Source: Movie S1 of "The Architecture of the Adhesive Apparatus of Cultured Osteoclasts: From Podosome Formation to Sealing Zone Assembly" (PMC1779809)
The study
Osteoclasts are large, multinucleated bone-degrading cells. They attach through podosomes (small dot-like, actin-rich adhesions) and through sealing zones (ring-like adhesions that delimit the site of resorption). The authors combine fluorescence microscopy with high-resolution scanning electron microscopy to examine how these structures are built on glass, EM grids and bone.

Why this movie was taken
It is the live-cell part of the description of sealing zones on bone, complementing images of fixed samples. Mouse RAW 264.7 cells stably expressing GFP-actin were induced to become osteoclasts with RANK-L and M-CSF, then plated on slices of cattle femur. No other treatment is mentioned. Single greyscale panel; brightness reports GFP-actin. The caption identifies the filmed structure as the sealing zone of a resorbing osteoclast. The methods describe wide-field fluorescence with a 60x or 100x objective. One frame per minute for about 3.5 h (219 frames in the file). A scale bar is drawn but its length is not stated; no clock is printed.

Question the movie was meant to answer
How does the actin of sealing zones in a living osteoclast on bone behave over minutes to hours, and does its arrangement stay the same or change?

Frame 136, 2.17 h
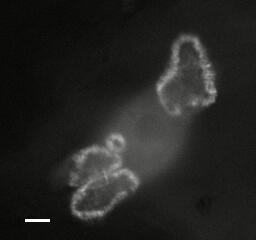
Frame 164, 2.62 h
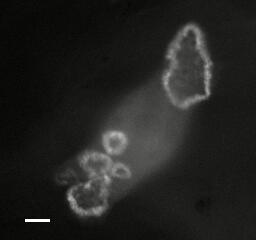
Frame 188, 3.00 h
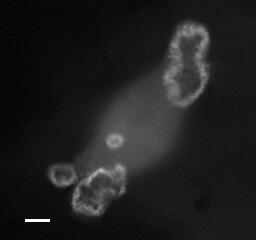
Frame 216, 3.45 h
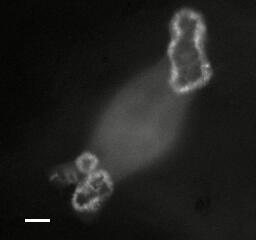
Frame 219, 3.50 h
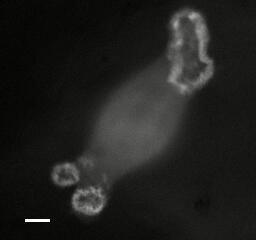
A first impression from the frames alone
Two neighbouring small rings alternate, roughly half a cycle apart, for about 40 minutes. Seen in the minute-by-minute notes: the outer ring is weakest near 2.84, 2.94, 3.08, 3.17 and 3.28 h, the inner near 2.91, 3.00, 3.13, 3.24, 3.32 and 3.40 h. The last frames end with the inner ring collapsing as the outer opens. Both come from the territory of one former ring. Inference: coupled oscillators, perhaps through a shared limited regulator, membrane tension or a local Rho-family signal. Simple hand-over of freed actin is weakened because the outer ring reopens at 3.47 h while the inner is still intact. Two independent rings with similar periods could also look alternating over so few cycles.

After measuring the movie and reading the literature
Two neighbouring bone-sealing actin rings take turns
In one living bone-eating cell, two small neighbouring actin rings faded and reformed about every seven minutes, and through seven cycles one was usually strongest when the other was weakest, although other neighbouring rings in the same cell did not clearly do this.

An osteoclast on bone does not hold one fixed seal: in this film its actin rings repeatedly fade and reform. Near the end, two small rings lie side by side at the pole opposite the large ring. The question was whether they take turns.

They do, in this one pair in one cell. One ring is usually bright when the other is faint. Their signals oppose each other in both halves of frames 174-219 (r = -0.78 overall), and 7 of 7 outer peaks fall within two minutes of an inner trough (p about 0.01). Periods are 6.8 and 6.3 min. Drift is under half a pixel and the large neighbouring ring does not explain it. Smaller discs, texture, and a by-eye event list gave weak or non-significant results.

Coupling is less secure. I tested other neighbours in the same cell: four early pairs and the inner-central pair show no clear antiphase, while a distant early pair reached r = -0.47. Those early discs are crude, but alternation cannot be called a rule. Independent oscillators with realistic jitter match the observed correlation in about 1-6% of simulations, before allowing that this pair was picked for looking striking.

What favours coupling is history. At frames 101-145 the same two places already opposed each other (r = -0.65, p = 0.001). Sampled frames 108-158 show them mostly within one elongated ring, whose outer end at times faded while the inner end persisted. The relation was weaker at 131-173 (-0.44) and absent at 47-100 (-0.06), with a phase nearer a quarter cycle at 141-173. I infer, without a test, that a lag along one ring became an alternation between two. Shared actin, a regulator, tension and competition for ground all remain possible; ablation, faster imaging and more cells are needed.

The source paper says only that sealing zones are highly dynamic. Its Fig. 4A shows this cell too sparsely to reveal the cycle; Fig. 4B maps one minute in which the outer end of the earlier ring is mostly lost, without comment. The closest opened study reports second-scale oscillations of actin cores in phase with close neighbours. Local oscillation and coupling are therefore a known kind; antiphase between whole rings at seven minutes was not found in the open papers searched. The alternation is confirmed, coupling is about as likely as not, and its mechanism is unknown.

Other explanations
(1) Independent oscillators with similar periods, about 35%: for - 7 cycles, pair picked post hoc, simulated chance 1-6% before selection, other neighbours not alternating and a distant pair nominally negative, inconsistent cycle-length covariation; against - 1:1 in 7 of 7 cycles and the same sign at the same site in 101-145. (2) Travelling loss/regrowth wave rather than a standing alternation, about 10% alone: for - about 100 deg offset at 141-173, graded phase at 87-110, outer rim leads at 174-219; against - near-opposite bulk phases at the end. It may be the source of the lag. (3) Hand-over or competition for actin or a regulator, a mechanism within coupling: not excluded. Summed-signal variance is 27% of the independent expectation and steps oppose in 32 of 45, but both restate anticorrelation and do not show transfer. The reader's objection does not exclude it. (4) Competition for ground: undecided. Gap stays near one place, edge positions r=-0.09, far halves -0.40, near halves -0.15, but the edge measure is truncated at that gap and overlap counting failed. (5) Body rocking/tension: flanks only weakly related (0.26/-0.32, -0.20/0.22), not excluded. (6) Artefact: unlikely; discs do not overlap, drift <0.5 px, haze r=0.01 with inner ring; faster dynamics aliased at 1 frame/min are possible. (7) Generic anticorrelation of regions with moving rims: same-geometry pairs reach the observed value in 2.1% here, <=0.1% in three earlier windows, but 14% of 85 pairs at 93-138 (a set including these sites).

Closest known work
Nearest opened: PMC9255968 (passages): actin cores in human sealing zones on bone oscillate (about 100, 25, 7 s), synchronous with neighbours up to about 2 um, little correlation between clusters. Same: local oscillation and coupling in sealing zones; different: in-phase cores at seconds, not whole rings in antiphase at 7 min. PMC5979552 (opened): sealing zone as self-organised actin wave with fusion/fission; no ring antiphase in passages. PMC3230604 (opened): ring growth and fusion need continuous adhesion. PMC5070766 (opened): sealing-zone diameter changes at 1/min, no inter-ring phase in passages. PMC5765046 (opened): rosette fission in fibroblasts. PMC11378572, PMC5904302 (opened): cortical actin oscillations and coupling as a class; the first cites conversion of travelling waves to standing oscillations (cited paper not read). PMC8639228 (opened): belt stability on glass. PMC10202956 (abstract only): podosome waves. Left as new: the antiphase of one pair of whole rings at about 7 min, and its presence at the same site before they separated.

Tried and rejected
Generality to other neighbours: not supported. Small-disc, texture and by-eye-minima tests: weak or n.s.. Large-ring area: segmentation jumped. Territory overlap: labels merged. Links to central, upper (outer -0.30, p=0.056; inner +0.35) and lower ring: none convincing. Central-ring event distances: no better than chance. Body rocking: weak. Facing-edge motion: truncated. Ten searches found no report of alternating sealing rings; subscription papers were out of reach.

